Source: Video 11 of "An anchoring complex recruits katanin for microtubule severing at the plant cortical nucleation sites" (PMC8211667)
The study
The authors use live confocal imaging and mutants of Arabidopsis thaliana to study how new microtubules form at, and are held at or freed from, sites on existing microtubules at the cortex of plant cells that lack centrosomes. They examine the proteins Msd1 and Wdr8 and the severing enzyme katanin.

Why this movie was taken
It is a wild-type example for the part of the study that follows individual nucleation complexes and the daughter microtubules formed from them. The cell is most likely a cotyledon pavement cell in interphase. Magenta is MZT1-GFP, a component of the gamma-tubulin ring complex that nucleates microtubules; green is mCherry-TUB6, which labels microtubules; overlap looks white. Single panel, 111 frames, about 2 s apart, with a printed clock running from -50 s to 170 s. The event used as time zero is not stated in the text available for this movie. Arrowheads and triangles are authors' annotations. Scale bar 2 µm.

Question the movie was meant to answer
How do an MZT1-GFP particle and the microtubules associated with it behave over time in a wild-type cell?

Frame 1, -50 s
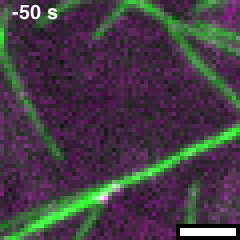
This cell builds its interphase microtubule array without a centrosome. Gamma-tubulin ring complexes, reported here by MZT1-GFP, are recruited from the cytoplasm mostly to the sides of existing cortical microtubules, where they template daughters. From other work, daughters usually branch at about 40° or grow parallel to the mother. The complex caps the daughter's minus end until katanin severs it there, freeing the daughter to move by treadmilling; a complex may also simply dissociate. Msd1-Wdr8 is thought to help anchor the complex to the daughter's minus end. This wild-type movie asks how long one complex stays and what becomes of its microtubule.

At -50 s, the cortex holds a sparse network of mCherry-TUB6-labelled microtubules. The brightest is probably a bundle, since a fainter strand splays from it on one side. MZT1 is concentrated in two neighbouring spots on this bundle, well above the diffuse, probably cytoplasmic, signal. A dim microtubule leaves the bundle beside the stronger spot at roughly 35-40°, as expected for a branched daughter still attached to its complex, although one frame cannot exclude a chance crossing or contact. Another single microtubule ends in open cortex short of the bundle; its polarity and whether it is growing or shrinking are not yet known.

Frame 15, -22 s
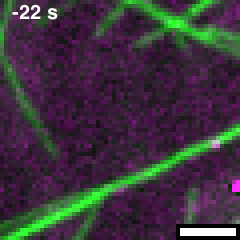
The complex at the branch point lost its MZT1 signal, yet the dim daughter stayed. MZT1 held its place at the daughter's base from -50 to -30 s, weakened at -28 s and was gone by -26 s, while the daughter still meets the bundle at -22 s. The complex has probably dissociated; this is not yet katanin release, which should free the daughter's base. The neighbouring weak spot faded by -46 s, so it was a brief visitor. As the branch complex leaves, MZT1 returns to almost that same neighbouring place, about 0.7 µm along the bundle, peaking at -24 s and nearly gone by -22 s: another short visit without a visible daughter. Farther along the bundle, a further MZT1 particle has been stationary since -36 s with no visible daughter, so it may be docked but inactive, or its daughter may run within the bundle.

Elsewhere, one long microtubule rapidly shrank toward the upper crossing after -32 s at roughly 15 µm/min, fast enough to indicate plus-end catastrophe. Meanwhile, another microtubule grew across that bundle, its tip emerging by -26 s and extending at about 6 µm/min, typical of a plus end. The solitary microtubule's end barely moved.

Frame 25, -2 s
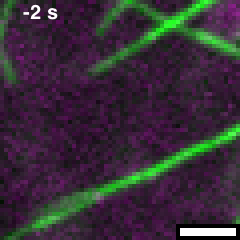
Loss of plus-end growth now outpaces assembly across this patch of cortex. The solitary microtubule paused until -12 s, then shrank about 3 µm by -2 s (roughly 17 µm/min), which identifies the exposed end as a plus end in catastrophe. The old branched daughter, which had outlasted its MZT1 signal, vanished between -12 and -8 s; it probably shortened back to its base, though detachment out of focus is possible, and nothing shows it leaving by treadmilling. The main bundle dims progressively on the side beyond that branch site, suggesting that one member depolymerised.

The stationary MZT1 particle farther along the bundle faded after -16 s without a visible daughter, consistent with a docked complex dissociating unused. At -2 s, MZT1 reappears very near the old branch site, perhaps a fresh complex docking there, but one frame cannot establish that it is stable or active. The microtubule that crossed the upper bundle keeps growing steadily, at about 5-6 µm/min.

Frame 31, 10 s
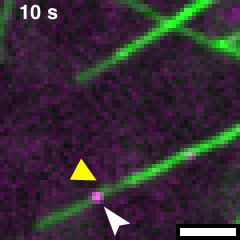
A nucleation complex has docked and stayed on the bundle, so the faint MZT1 signal at -2 s was a genuine arrival. MZT1 brightens sharply at 0 s and holds its place through 10 s while the polymer around it thins, as expected of a complex tethered to a mother microtubule. This recruitment is probably the event defining time zero. A faint new signal just beyond the complex at 10 s, where the authors add a second mark, may be a nascent daughter, but it is still too short to separate from the mother or to show its direction.

The mother bundle is losing polymer: its brighter stretch recedes about 1.2 µm away from the complex, while the opposite arm shortens to an end that stays put from 6 s. Two microtubules elsewhere also retreat from view, by 2 and 6 s. The microtubule that crossed the upper bundle slows to about 2-3 µm/min, while brighter signal advances behind its tip, probably a second plus end growing alongside.

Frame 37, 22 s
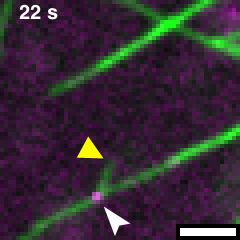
The docked complex is active: it has nucleated a branched daughter. From about 12 s a dim mCherry-TUB6 strand resolves from the mother, reaching about 1.3 µm by 22 s while MZT1 stays at its base. It diverges at about 40-45°. The free tip advances at roughly 4-6 µm/min, as expected of a plus end, so the complex probably still caps an anchored minus end. Recruitment preceded visible polymer by about 10 s, though a short seed could have been hidden against the mother.

The mother's formerly paused arm regrows after about 14 s and leaves the view, suggesting a rescued plus end pointing away from the daughter. If that microtubule is the mother, this branch points backward, but the bundle may contain both polarities. Its brighter stretch retreats another 1.7 µm, leaving a dimmer microtubule still supporting the complex. The upper microtubule speeds up again to about 5-6 µm/min, and the brighter front follows, supporting a second plus end.

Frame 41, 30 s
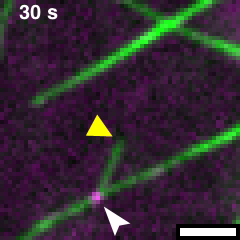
The nucleated daughter is elongating steadily while its complex stays anchored. MZT1 remains at the branch base within about a pixel and without obvious loss of signal, 30 s after the recruitment at 0 s. The daughter lengthens from about 1.4 to 2.2 µm (about 6 µm/min), all of it at the free tip. This strengthens the view that tubulin adds at a distal plus end while the gamma-tubulin ring complex caps an immobile minus end. The branch still diverges at about 45°, with no gap at its base, so nothing yet indicates katanin release. Msd1-Wdr8 probably contributes to this hold, but neither protein is imaged here.

The mother's brighter stretch retreats another 0.8 µm, at about 6 µm/min and so somewhat more slowly than before, and the complex remains on the dimmer microtubule. The upper microtubule extends at about 5-6 µm/min, with the brighter front close behind, still consistent with a second growing plus end.

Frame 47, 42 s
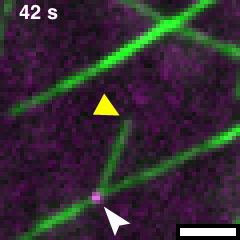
The complex is still anchoring its daughter's minus end more than 40 s after recruitment, while the plus end adds tubulin. MZT1 stays at the branch base without clear loss, and the daughter extends steadily from about 2.2 to 3 µm, all at its free tip. That is near 4 µm/min, slightly slower than before but without a lasting pause. The branch angle holds at about 45° and no gap opens at the base, so there is no sign of either katanin release or complex dissociation.

The mother's brighter stretch recedes by nearly another 1 µm, so the complex does not need that lost polymer to stay docked. On the other arm, brighter signal extends steadily toward the complex by about 1.2 µm, at 5-6 µm/min; this pace suits the plus end of a second microtubule growing along the mother better than a focus change or uneven labelling. The upper microtubule grows at about 4-5 µm/min, with the brighter front still following. Diffuse MZT1 near the upper bundle never settles into a stable spot, so it is not evidence of docking.

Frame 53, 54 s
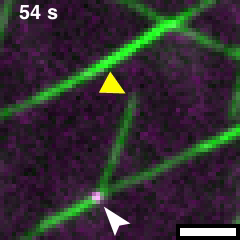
The complex still anchors the daughter's minus end 54 s after recruitment while its plus end grows without pausing. MZT1 stays at the branch base, and the daughter extends from about 3.0 to 3.9 µm (roughly 4.5 µm/min), all at its free tip. No gap opens at its base, so neither katanin release nor complex dissociation has occurred.

The mother regains polymer on both sides. Its brighter signal on the arm pointing away from the daughter advances about 1 µm, near 5 µm/min, and reaches the complex, supporting a second microtubule growing along it. Its whiter MZT1 spot probably reflects that added tubulin rather than more MZT1. On the opposite arm, another MZT1 particle appears at 44 s and is gone by 50 s, and the brighter stretch moves back about 0.6 µm toward the branch. Plus-end rescue is probable; a parallel daughter from that brief visitor is possible but unresolved.

The upper microtubule's tip leaves view with the brighter front still following, while the bundle dims beyond the crossing by 54 s, suggesting that one member shortened there.

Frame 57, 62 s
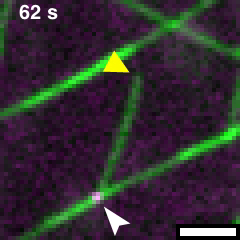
The complex keeps anchoring its daughter for at least 62 s after recruitment. MZT1 stays at the branch base while the plus end takes the daughter from about 3.9 to 4.6 µm (about 5 µm/min), still roughly 1 µm short of the upper bundle. No gap opens at the base, so nothing indicates katanin release.

The mother gains polymer past the complex: the brighter signal arriving from the arm behind it now reaches about 0.8 µm beyond, farther than the daughter's base could explain. A second plus end has therefore probably grown past the docked complex without dislodging it. On the opposite arm, another MZT1 particle appears at 56-58 s and is gone by 60 s. The brighter stretch there advances about 0.7 µm toward the branch, supporting a growing plus end.

The upper bundle loses polymer between the crossing and its brighter stretch. The loss follows the dimming already seen beyond the crossing, then clears more than 1 µm within 2 s between 56 and 58 s before slowing, while the front keeps growing away from it. Such speed suits a shrinking plus end that has come through the crossing better than slow loss from a minus end freed there, although severing at the crossing cannot be excluded.

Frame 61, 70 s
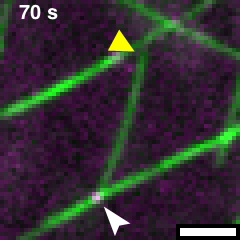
The daughter's plus end has crossed the remaining gap and reaches the upper bundle by about 70 s, while its complex still anchors the minus end. The daughter lengthens from about 4.5 to 5.5 µm (roughly 7 µm/min, faster than before). MZT1 stays at the attached base, so there is no sign of katanin release. The tip meets the bundle at about 50°; in other plant cells, such steep encounters usually end in crossover or catastrophe rather than zippering, but the outcome is not yet visible.

Along the mother, brighter signals from both sides advance toward each other by 0.7-1 µm, probably two opposing plus ends and thus mixed polarity. Farther along, a strand emerges across the mother from 66 s, in line with a microtubule arriving from the other side. Crossover is likely, since no MZT1 spot marks a new branch there.

The upper bundle's rear boundary retreats another 0.5 µm. MZT1 seems to appear there at 70 s, perhaps a docking complex, but one frame cannot show it stays.

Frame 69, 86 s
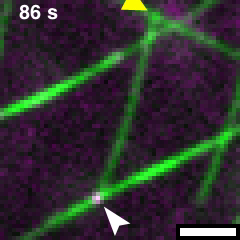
The daughter has crossed the upper bundle, and its complex still holds the minus end 86 s after recruitment. The daughter's tip emerges beyond the bundle at about 78-80 s and reaches the next microtubule by 84-86 s, taking its length from about 5.5 to 7 µm (5-6 µm/min). The encounter therefore ends in crossover rather than catastrophe or lasting zippering, at most with a brief alignment at contact. MZT1 stays at the attached base, so there is no katanin release. The new crossover could become a severing site, but the daughter is still continuous through it.

The MZT1 signal on the upper bundle persists, unlike the earlier brief visitors, and the rear boundary stops retreating there. The complex may cap the minus end of a microtubule running parallel within the bundle, although fresh docking remains possible.

Along the mother, the two opposing fronts meet at about 72 s and pass each other. The stretch where they overlap becomes the brightest polymer and widens both ways, by about 1 µm toward the branch and nearly as much away from it. This is what antiparallel microtubules growing side by side should produce, so the mother bundle very probably has mixed polarity. The strand crossing farther along grows about 1.6 µm, near 6 µm/min and with no MZT1 at its crossing, which strengthens the crossover reading.

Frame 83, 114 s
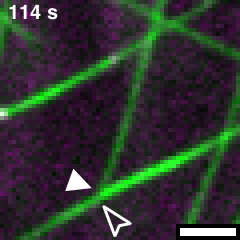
The branch-site complex lost its MZT1 signal between 96 and 100 s, ending a stay of nearly 100 s, while the daughter remained. MZT1 stays bright through 96 s, so this is abrupt loss rather than gradual fading. The daughter's base still meets the mother at 114 s, with no resolved gap. Its minus end is therefore still close to the mother but probably uncapped or newly severed; katanin could already have cut it without yet causing a visible retreat. Shortening or displacement at the base would support release. Meanwhile, the plus end passes the next microtubule and leaves view by about 100 s.

The mother's brighter stretch reaches the branch by about 104-110 s, supporting plus-end growth there. Its arrival close to MZT1 loss may be coincidental. Behind it, polymer thins between the brighter stretch and the crossing strand by 96 s, then begins to refill as the opposing front advances.

By contrast, MZT1 on the upper bundle has held since 70 s, strengthening the case for a docked complex. A second MZT1 signal on that bundle, at the edge of view, is steady from about 96 s and brightens, without a resolved daughter. The strand crossing the mother grows out of view, still without MZT1 at its crossing.

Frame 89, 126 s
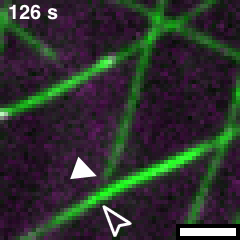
The daughter's minus end has come free of the mother and is slowly shortening, which favours the release I was waiting for. The polymer at the old branch site thins, and by 122-126 s its lower end sits about 0.4-0.5 µm from its 114 s position, followed by the authors' filled mark. The gap is only just resolvable, but the retreat is progressive, at about 2 µm/min. That is far slower than the plus-end catastrophes seen earlier and fits gradual loss from an uncapped minus end. The rest of the daughter stays in line, so this looks like treadmilling rather than sliding, although its plus end is out of view. Katanin probably cut the base: in other work, complexes and daughters stay attached in katanin mutants, and Msd1-Wdr8 recruits katanin to nucleation sites [PMC10095862]. Spontaneous complex loss could also expose this end, and katanin is not imaged.

The mother stays intact, and its brighter stretch advances about 0.4 µm past the branch site. MZT1 persists at the rear boundary of the upper bundle, but both now sit about 0.3 µm farther from the crossing than at 90 s, so this complex appears to move with that end rather than hold one fixed point. Toward the edge of view, the same bundle loses polymer by 116 s, probably catastrophe of one member, while the MZT1 signal there remains. Beyond that bundle, another microtubule grows toward it at about 5 µm/min.

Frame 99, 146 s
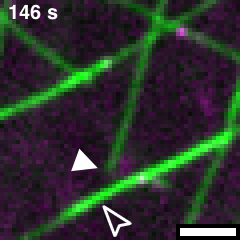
The daughter is now clearly free of the mother: open cortex of roughly half a micron or more separates its base from the intact bundle. Its minus end keeps retreating, but only about 0.3 µm in 20 s (near 1 µm/min). The remaining lattice stays in line, so slow subunit loss continues to explain the movement better than sliding.

The mother meanwhile supports a second round of nucleation. A new MZT1 particle docks about 1.6 µm from the old branch site by 132 s and stays put. From about 140-142 s, a dim strand emerges beside it on the mother's opposite flank, reaching roughly 1 µm at about 50°, so this complex is probably active. These two daughters lean the same way along the mother, whereas the branch already present at the start leaned the other way.

Another MZT1 particle appears beyond the upper crossing at 136 s, strengthens and persists, with no resolved daughter. On the upper bundle, MZT1 at the rear boundary fades to a faint trace by about 138 s, and the signal at the edge of view is gone by 140 s, so both complexes have probably dissociated or nearly so. The incoming microtubule reaches the upper bundle by about 136-140 s; local brightening then suggests overlap or brief alignment, with crossover still unresolved.

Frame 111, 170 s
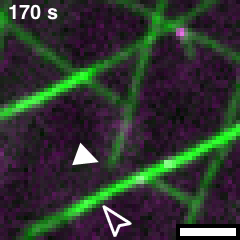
Nucleation now outpaces visible turnover here. The new complex on the mother is clearly active: MZT1 stays at its base while the daughter lengthens from about 1.1 to 2 µm, meeting the neighbouring microtubule by 162-166 s. The persistent MZT1 particle beyond the upper crossing also proves active, with a strand branching from it at roughly 50° by 166 s, about 30 s after arrival. Another MZT1-bright spot holds on the mother from 162 s, without a daughter, whereas one near the old branch site lasts only from 154 to 156 s.

The freed first daughter loses only about 0.2 µm more at its minus end (0.5 µm/min), so it is persisting after release rather than collapsing.

The incoming microtubule crosses the upper bundle, emerging by 150 s and nearing the first daughter by 170 s, with no MZT1 at the crossing. The last faint MZT1 trace farther along that bundle is lost around 154 s, and the bright polymer then retreats about 0.7 µm to the new crossover. Loss of the complex exposing a minus end, or katanin cutting at the crossover, could each explain this.

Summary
This cortex builds its microtubule array without a centrosome: γ-tubulin complexes dock on existing microtubules and nucleate branches, which can later detach. A complex marked by MZT1 docked on the mother bundle at about -2 to 0 s. By 12-22 s it had nucleated a daughter at about 45°, whose plus end grew at roughly 4-7 µm/min while the complex held the base still. The daughter crossed the upper bundle at about 78-80 s. MZT1 left between 96 and 100 s, and from about 116 s the minus end retreated, leaving a clear gap by 146 s while the rest of the daughter persisted. Two further complexes docked at about 132-136 s and were producing branches by about 142 and 166 s. By contrast, several MZT1 visits to the mother lasted only a few seconds and made no visible daughter. Meanwhile the mother bundle kept remodelling: one bright front retreated, a plus end grew past the complex by about 62 s, and opposing fronts met at about 72 s and passed, all without dislodging it.

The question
The movie answers this clearly for one complex and partly for the mechanism. The complex docks, nucleates within about 12 s, holds its daughter's minus end for nearly 100 s (22 and 54 s frames), then disappears abruptly (gone by 100 s). The daughter outlives it, separates from the mother and slowly shortens at its minus end (126-170 s). This order fits release followed by treadmilling, although the plus end is out of view by then. In other work Msd1-Wdr8 both anchors the daughter and recruits katanin to cut it free, and without this complex daughters can detach without katanin [PMC10095862]. Katanin severing is therefore the likely cause here, but neither katanin nor Msd1-Wdr8 is imaged, so spontaneous dissociation remains possible. One main event cannot establish typical lifetimes.

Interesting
First, MZT1 returned at -2 s to within about 0.15 µm of the site it left by -26 s, and the new daughter grew from the opposite flank and the opposite way along the mother. A second place 0.7 µm along was also visited twice (-50 and -26 to -22 s). A recruiter such as augmin might persist at such places; confidence is low, since chance is plausible. Compare spacings between events with randomised positions, and image augmin.

Second, visible minus-end retreat began 16-20 s after MZT1 loss, then slowed from about 2 to 0.5 µm/min. A stabiliser such as SPIRAL2, which lowers minus-end loss in other work [PMC10980340], could restrain it. The slowing is moderately secure, the cause speculative. Co-image katanin, SPIRAL2 and MZT1, and measure retreat in *spr2* mutants.

Third, the mother supports branches in both directions: the two daughters seen to form lean one way, but the branch present at the start leaned the other, and opposing fronts overlapped along the bundle. Complexes may read the polarity of individual bundle members rather than of the bundle. With three branches, one of unseen origin, confidence is low; map polarity with EB1 and score many branches.

